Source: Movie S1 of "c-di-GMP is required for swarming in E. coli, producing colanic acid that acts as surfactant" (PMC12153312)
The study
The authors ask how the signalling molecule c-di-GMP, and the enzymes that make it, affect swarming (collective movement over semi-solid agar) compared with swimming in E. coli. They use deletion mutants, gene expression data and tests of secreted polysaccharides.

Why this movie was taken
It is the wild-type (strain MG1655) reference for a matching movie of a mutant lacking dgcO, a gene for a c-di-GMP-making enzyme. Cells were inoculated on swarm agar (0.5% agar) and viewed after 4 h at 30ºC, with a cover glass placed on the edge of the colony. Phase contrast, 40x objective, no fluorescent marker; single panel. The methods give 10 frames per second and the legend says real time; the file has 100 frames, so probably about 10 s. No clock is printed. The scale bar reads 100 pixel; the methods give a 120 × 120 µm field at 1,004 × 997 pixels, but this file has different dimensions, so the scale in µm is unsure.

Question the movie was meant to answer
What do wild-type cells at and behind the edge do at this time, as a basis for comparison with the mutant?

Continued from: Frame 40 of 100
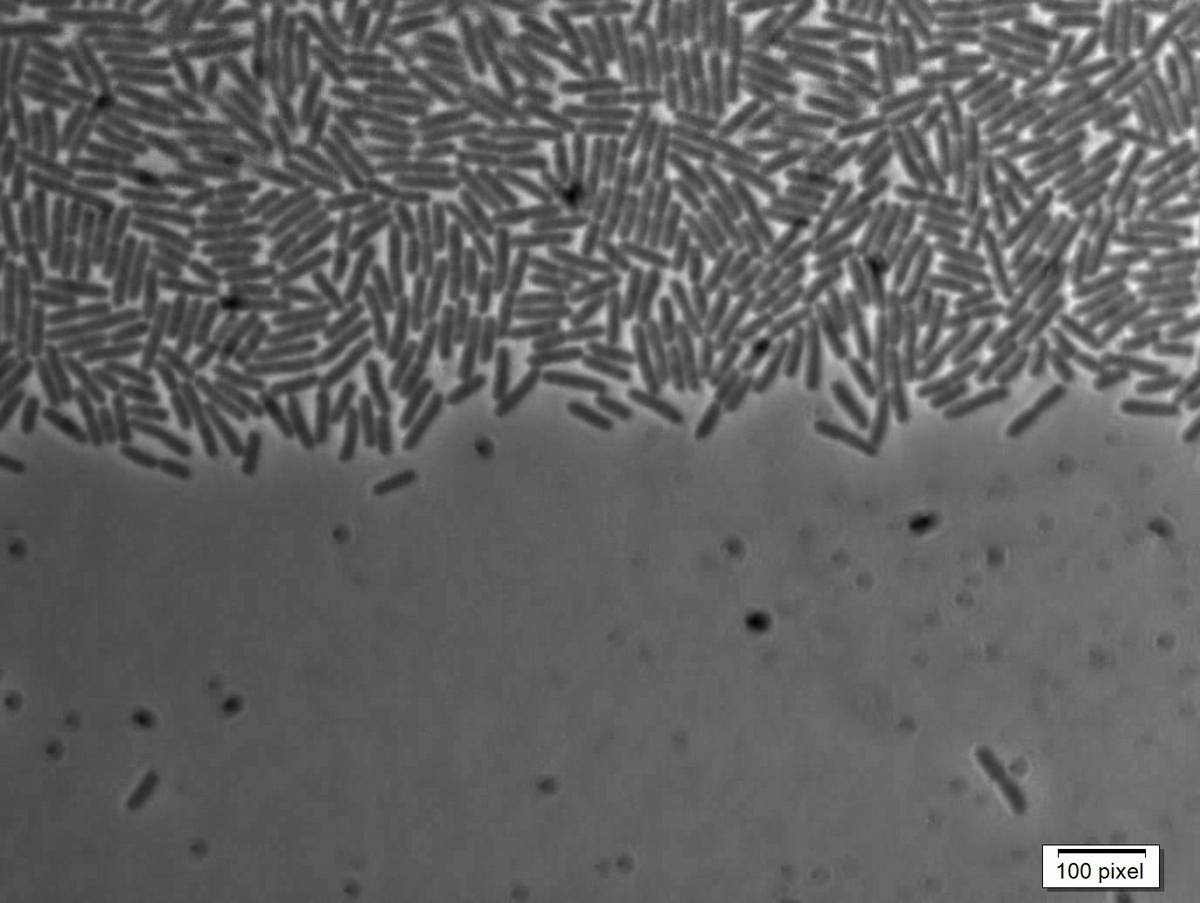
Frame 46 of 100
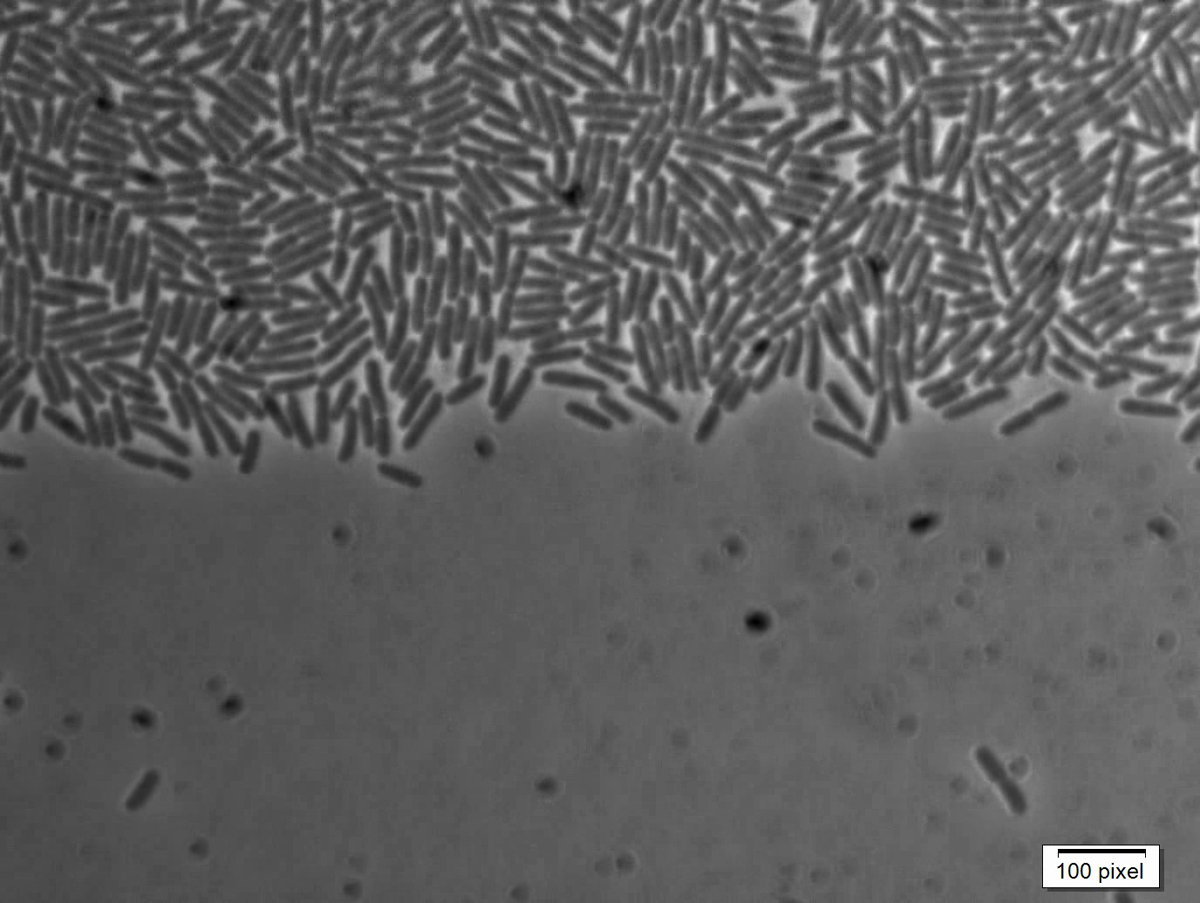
The rod nearest the swarm is probably being turned by flagellar torque or by fluid the swarm stirs. It pivots in one direction by about 45°, two-thirds of it in a single step of the recording, while its centre moves only a fraction of a cell length closer to the colony. Passive rotation of a micrometre-sized body in water (diffusion coefficient about 0.16 rad²/s for a 1 µm-radius sphere, PMC3329434) would typically be only 10-15° over such a step, so heat alone now looks less likely. Turning with so little travel suggests partial tethering or a thin film. The two farther rods stay fixed, so liquid may be available mainly beside the swarm.

Some rim cells also rotate in place: the joined pair toward the right flattens by about 10°, and a rod near the middle swings more upright beside its neighbour. Most cells behind them keep their neighbours, and the border holds. Deeper, the upright stack that had survived is pared down as oblique rods replace its inner part, and a gap opens to its right, so aligned groups shelter cells only briefly from the moving layer.

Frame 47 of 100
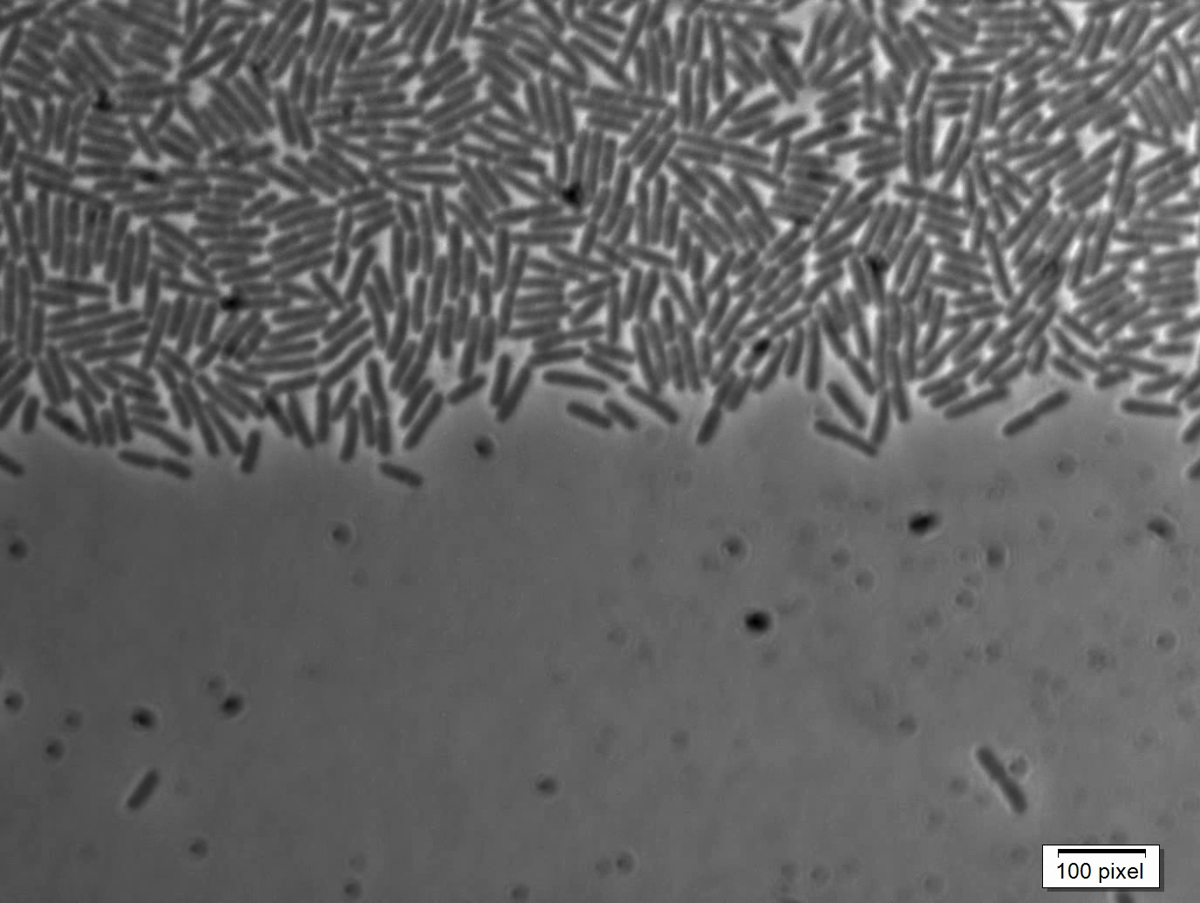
The swarm switches between still and moving cells over very short distances, and a single step of the recording is enough to show it. That step probably spans about 0.2 s, since cells throughout the mixing layer change about twice as much as between most neighbouring frames. In the deepest rows, rods rearrange into a fan around an opening right of centre, while another gap opens on the left where rods had been side by side. Cells there can shift by a good part of their length, too fast for growth and consistent with flagellar thrust passed on by contact and fluid. Nearer the rim on the right, by contrast, almost every rod keeps its neighbours and angle, so several rows absorb the push without passing it to the border.

The exception is a rim rod at the far left, which swings about 25-30°. That is large for thermal rotation in so short a time, so flagellar torque or local flow is likelier, though the cell is only partly in view. Other rim cells, including the joined pair toward the right, barely move. The nearest isolated rod pauses, and the two farther rods stay fixed.

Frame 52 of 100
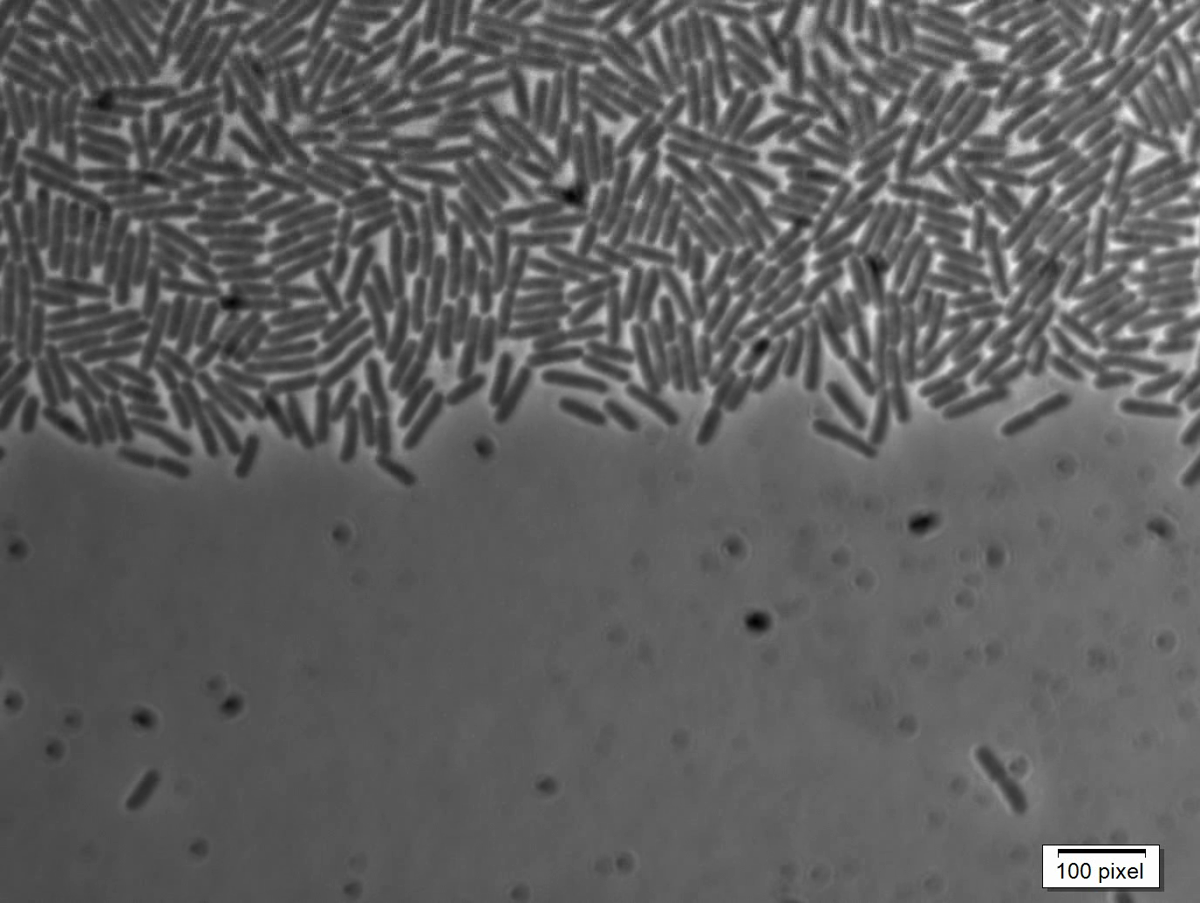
The swarm's nearest outlying cell has pivoted its inner end against a rim rod, a contact consistent with flagellar pushing or flow toward the colony. Over the first 0.2 s the rod turns until it lies parallel to the front. It then swings back about 35-45° within one or two frames as its inner end reaches the rim, and holds. Its centre moves only a small part of a cell length, so turning makes the contact, not a long swim. The reversal argues against a steady one-way torque. A change in motor direction, a shifting flow or capillary attraction at close range could each explain it, and its stopping on arrival suggests contact holds it.

Behind the border, deep rods fill the fan's opening and the left gap within 0.5 s, replacing upright cells with oblique files, while other small gaps appear. The outer four or five rows mostly keep their neighbours, including the crosswise stack. At the rim, one rod tilts about 10° and two end-to-end rods part slightly; the front still does not advance.

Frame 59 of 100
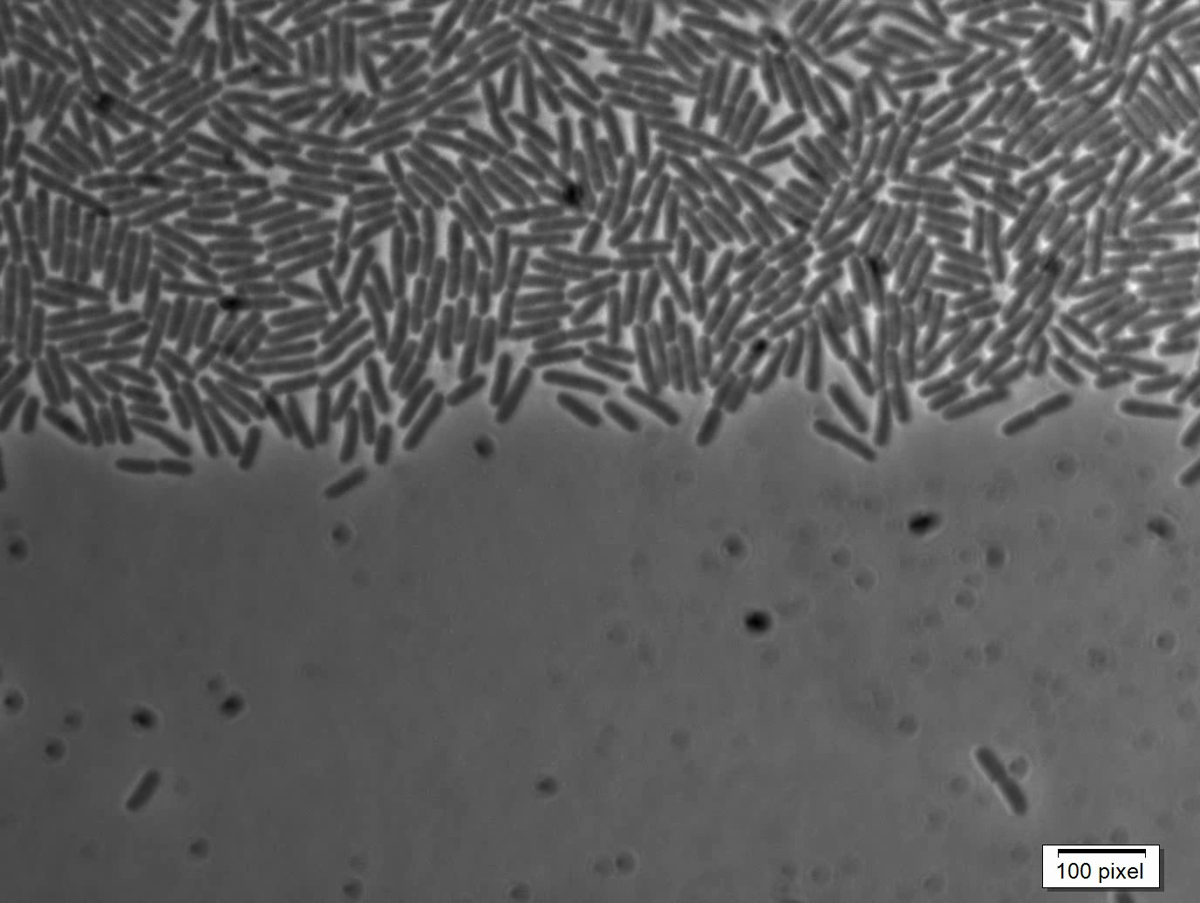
The rod nearest the swarm breaks away from the rim it had just reached, showing that a cell at the border can still move when it has liquid and free space. Over about 0.7 s it swings in one direction by roughly 65-70°, passing through an orientation parallel to the front, while travelling about a cell length along the border and ending slightly farther out. That is too much turning for heat alone, so flagellar thrust or flow along the rim is likelier. In E. coli swarms, a jammed cell's flagella often roll to its side, turn the body about its blocked end and carry it off in a new direction, in about half a second (PMC7326100); this escape looks similar, though flagella are not visible. My earlier idea that contact holds it there was wrong, and capillary attraction alone cannot explain its leaving.

At the left rim, a joined pair turns as one unit until it lies nearly parallel to the front. The border, the two farther rods and most of the outer rows hold still. Deeper, rods fill gaps on the right while an upright stack assembles between new openings right of centre, so mixing continues without outward push.

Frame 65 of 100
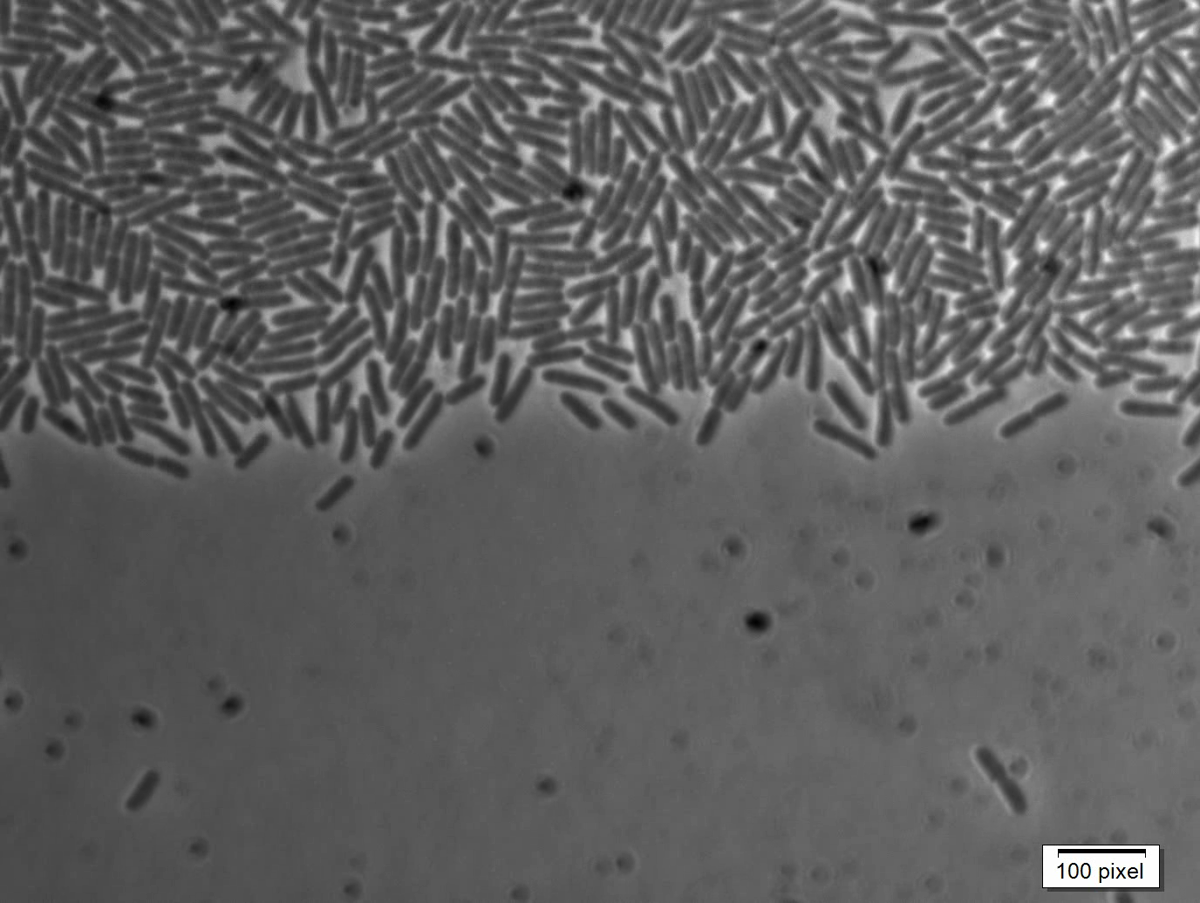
The swarm's moving layer reaches closer to the border near the middle of the front, which supports a limit that shifts as cells wedge and loosen. About two to three cell lengths behind the rim, a few rods slide inward and swing within 0.2-0.3 s, leaving a gap that stays open to the end. The upright rods on its outer side and the crosswise stack beside it keep their neighbours, so the disturbance stops there instead of pushing the border out. Deeper, an upright stack assembles near the middle, while on the left rods fan around an opening that appears only in the last 0.1-0.2 s.

The nearest outlying rod moves roughly a third of a cell length outward and along the rim while turning about 12°, nearly all in the first 0.3 s, then stops. Intermittent flagellar drive or brief local flow would fit. At the left rim the joined pair tilts about 15° away from parallel to the front, and a short rod nearby swings about 25°. The border and the two farther rods stay put.

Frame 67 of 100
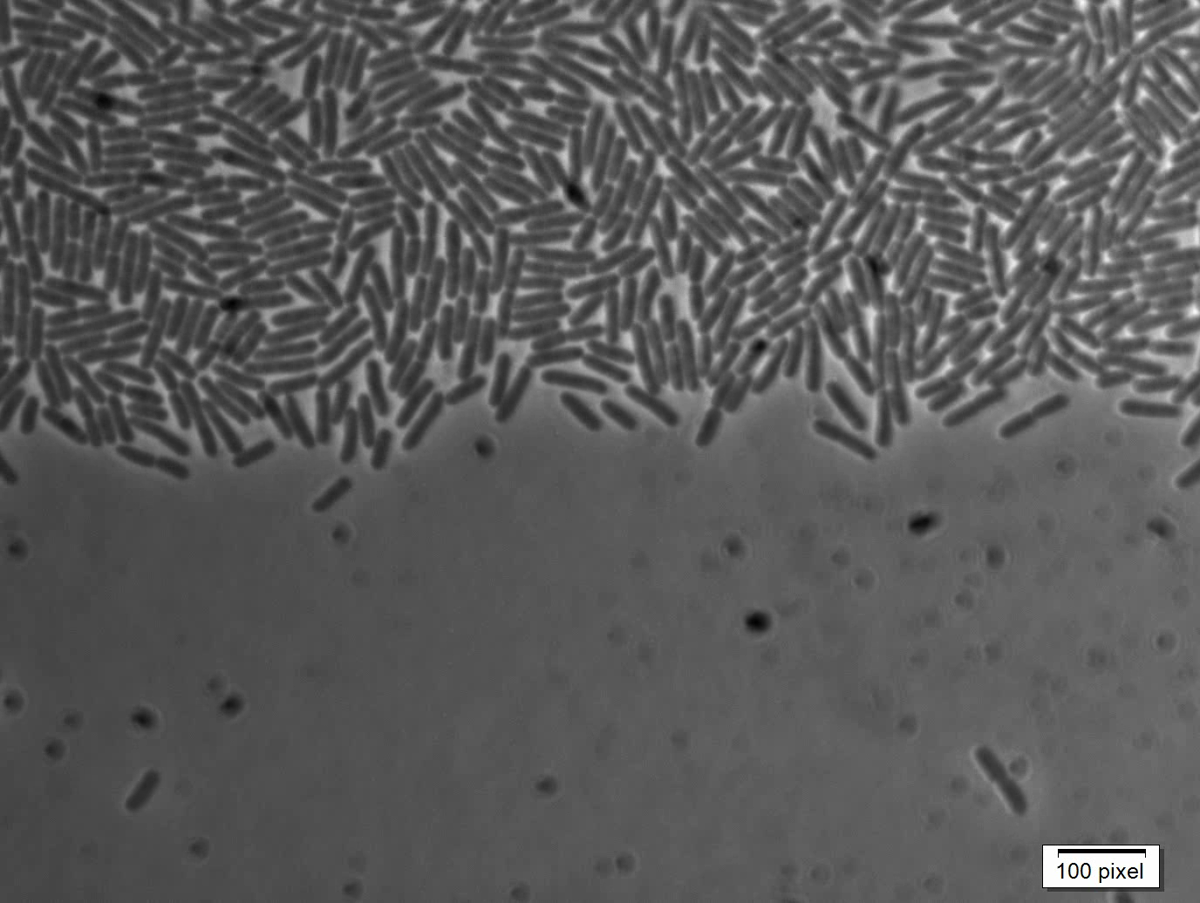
The swarm's deep aligned groups dissolve almost as soon as they form, while the jammed rows in front of them stay put. On the left, the fan of rods holds for the first 0.1 s. In the next 0.1 s it breaks up, as an upright pair and oblique rods move in and fill much of its opening. The upright stack near the middle tilts over as a group, so contact is probably turning its members together. Nearer the rim, the recently opened gap stays open and the crosswise stack beside it keeps its neighbours. Free space alone is therefore not enough to make cells move: the rods around it are probably wedged or too weakly driven to enter.

At the left rim, the short rod that swung earlier flattens by roughly another 15-20°, and a partly visible rod at the far left also tilts. Flagellar torque or local flow could do this, though thermal motion may contribute. The nearest outlying rod turns only a few degrees, and the border does not advance.

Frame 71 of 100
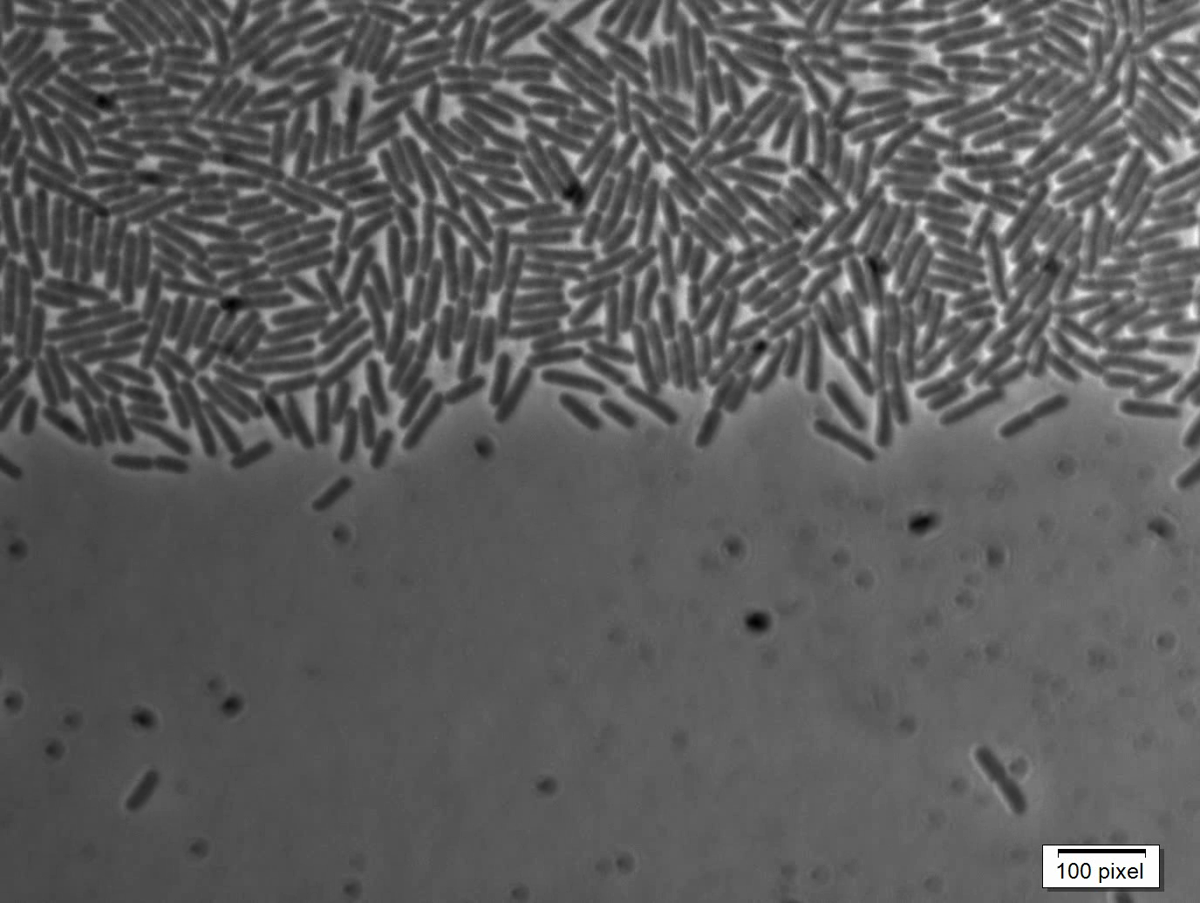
The swarm's moving layer again trades one short-lived arrangement for another while the outer rows hold. Right of centre, deep rods fill the openings beside a long oblique file within about 0.2-0.3 s. The file's inner part breaks up, replaced by crosswise stacks and upright rods, while its outer rods largely keep their places. Flagellar thrust passed on by contact is the likely driver, and the rebuilding stops about where rods become wedged. On the left, another gap opens deep in the layer. The gap left nearer the middle of the rim narrows a little but stays open, and the crosswise stack beside it persists.

At the left rim, the joined pair swings back about 15° toward parallel with the front over the whole 0.4 s, its two halves turning together and reversing their earlier tilt. Back-and-forth turning fits fluctuating thrust or flow on a held pair; Brownian motion may contribute. The partly visible rod at the far left flattens further. The nearest outlying rod stays still, and the border does not advance.

